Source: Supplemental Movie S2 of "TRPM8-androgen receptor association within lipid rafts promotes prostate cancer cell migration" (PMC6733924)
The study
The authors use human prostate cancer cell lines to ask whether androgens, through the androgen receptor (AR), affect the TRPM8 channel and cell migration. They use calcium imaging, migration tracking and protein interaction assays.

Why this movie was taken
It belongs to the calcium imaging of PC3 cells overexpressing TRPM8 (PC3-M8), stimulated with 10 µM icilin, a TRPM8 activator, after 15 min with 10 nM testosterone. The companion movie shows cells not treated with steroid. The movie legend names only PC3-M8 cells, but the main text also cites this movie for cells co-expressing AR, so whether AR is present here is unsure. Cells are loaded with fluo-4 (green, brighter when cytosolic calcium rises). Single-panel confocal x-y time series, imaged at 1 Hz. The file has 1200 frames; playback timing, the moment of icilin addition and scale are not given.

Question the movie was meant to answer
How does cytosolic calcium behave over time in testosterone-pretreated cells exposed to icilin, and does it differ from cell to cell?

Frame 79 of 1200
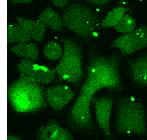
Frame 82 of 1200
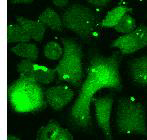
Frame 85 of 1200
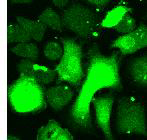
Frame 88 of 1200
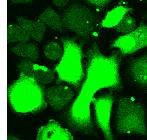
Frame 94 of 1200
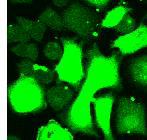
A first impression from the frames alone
Calcium leads at one end of the bent cell, then the polarity reverses hundreds of frames later. Seen: the broad end doubles about seven frames before the far tip; later the far end stops falling, rises by about a tenth and becomes the brighter end near frame 316, and it stays so through much of the late movie. A fixed thickness or dye gradient cannot give both orders. Inference: entry or release sites differ along the cell, and the end that fires first may also desensitize, empty or pump out first. In a migrating cell such a swap could bear on front-rear signalling, but no migration is shown.

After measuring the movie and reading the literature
Calcium spreads end-to-end; the later "swap" mostly restores baseline
In one elongated prostate cancer cell (or possibly two touching cells) the drug-evoked calcium rise starts at one end and reaches the other about six seconds later, and the later swap of the brighter end is mostly a return to the brightness pattern present before the drug, plus a small second rise at the far end.

What cannot be tested comes first: without a ratio or volume dye, a membrane marker or blockers, this movie cannot show the cause, and whether the bent shape is one cell is not settled.

The shape does light up from one end. With each point divided by its own pre-icilin value, the outer margin of the broad end rises first and the far lobe passes the same level 5.6-5.8 frames later at three thresholds. The delay ramps along the far half at about 5 um/s. Scan order, drift and clipping do not explain it. It is not exceptional: 7 of 8 measured responders in this field have end-to-end lags above 1 s, and 4 of 6 cells in the companion movie do at the first rise, though all six lags there are short, 0.3-1.7 s. Waves that cross a cell are well known, usually faster in somatic cells.

The "reversal" is where the first reading misleads. The far end was already brighter before icilin, by 1.27. The transient inverts this to 0.48, and at frame 317 it is 1.26, when the two ends have equal F/F0. A fixed gradient plus a wave that favours the broad end gives both orders. Two results limit this. The ratio then overshoots, to 1.23 times baseline near frame 411, before settling near 1. And only 3 of 8 responders regain their own baseline ratio by frames 301-331, so the account is for this cell only.

One part survives. Between about frames 225 and 290 the far lobe rises 12% while the broad end falls 22% and three non-responders fall 5-6%, with unchanged lobe width. One-ended rises of this sort were found in 4 of 8 responders and 0 of 5 non-responders; this is the most divergent of seven. I infer small local calcium events, without excluding axial shape change.

The main rival is two cells. Correlation across short gaps never falls to the level of two known borders, and the authors number the shape as one cell. But at matched distance its broad-to-neck part correlates at about 0.3, against 0.55-0.84 in seven other responders. I give two cells about 30%.

The paper plots this cell as number 6 of Fig. 2B with one trace, which shows that AR is present; no examined passage, calcium figure or legend describes differences within a cell. Local desensitisation, emptying, pumping and migration are untested. Verdict: a wave of a known kind, a baseline gradient read as reversal, and a minor unreported local rise.

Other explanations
1. Reappearance of a fixed dye/thickness gradient as the main cause of the raw swap (~80%; part of the best reading). For: 1.27 before, 1.26 after. Against as the full story: the far end itself rises 12%; overshoot near 411.

2. Two abutting or overlapping cells (~30%, raised after the check). For: end-to-end fluctuation r 0.10-0.11; r 0.29-0.31 at 15 px in the broad-to-neck part against 0.55-0.84 in 7 other responders; far-lobe events end at a fixed place. Against: the weakest correlation is not at the place where the far events end (there 0.46-0.74 at 15 px); short-gap correlation never falls below 0.65, while two S2 borders give minima of -0.01 and -0.11 (a border in S1 gave 0.70, so the test is weak there); onset ramps; the authors number the whole as cell 6.

3. Focus or shape change (~15% for the second rise, <3% for the lag). For: non-responders dim 25% by about frame 250 and their end ratios drift. Against: that is downward; 0 of 5 non-responders show a one-ended rise; width unchanged.

4. Icilin arriving as a front (~10% for the lag). For: cells start over frames 75-95, and lag sign differs between cells. Against: no simple direction; the neighbour beside the far lobe crosses 1.5 x F0 at 81, the far lobe at 83.

5. Nuclear dye behaviour prolonging the broad end's decay: plausible (~40% contribution), not testable.

6. Scan order, drift, clipping: rejected for the lag.

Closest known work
PMC4300085 (opened at passages), nearest: intracellular calcium waves cross cells from one pole to the other, with compiled speeds, and abortive local waves exist. Same kind of event; it is a model of IP3-receptor release, not icilin/TRPM8.
PMC6733924 (opened): same recording, whole-cell traces only.
PMC7593626 (opened at passages): front-rear calcium gradients in migrating myoblasts with a two-dye ratio; no ratio dye or migration here.
PMC4627303 (opened at passages): androgen-regulated TRPM8 in prostate cancer, menthol calcium imaging per cell; the passages show no subcellular spread.
PMC10952723 (search result only): cites work on local and global calcium oscillations in exocrine cells.
Left as new: only that icilin-evoked calcium in this field spreads end-to-end and can rise at one end alone; no paper found on this in TRPM8-expressing prostate cells (abstract-level search).

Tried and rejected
Duplicate frames: none found. Drift: too small; debris tracking unusable in clipped frames. Spot area as a focus readout: inconclusive. Sharp edge at frame 901 as proof of two cells: rejected, near a likely compression-block border and smoother in 903-909. Two-source mixture fit of the neck: slow residuals of 4-6%, not decisive. Far-end dominance as a lasting polarity: rejected after normalisation. "Return to baseline ratio" as a general rule: rejected, 3 of 8 cells. My earlier use of short-gap correlation as good evidence for one cell: weakened by the matched-distance test.

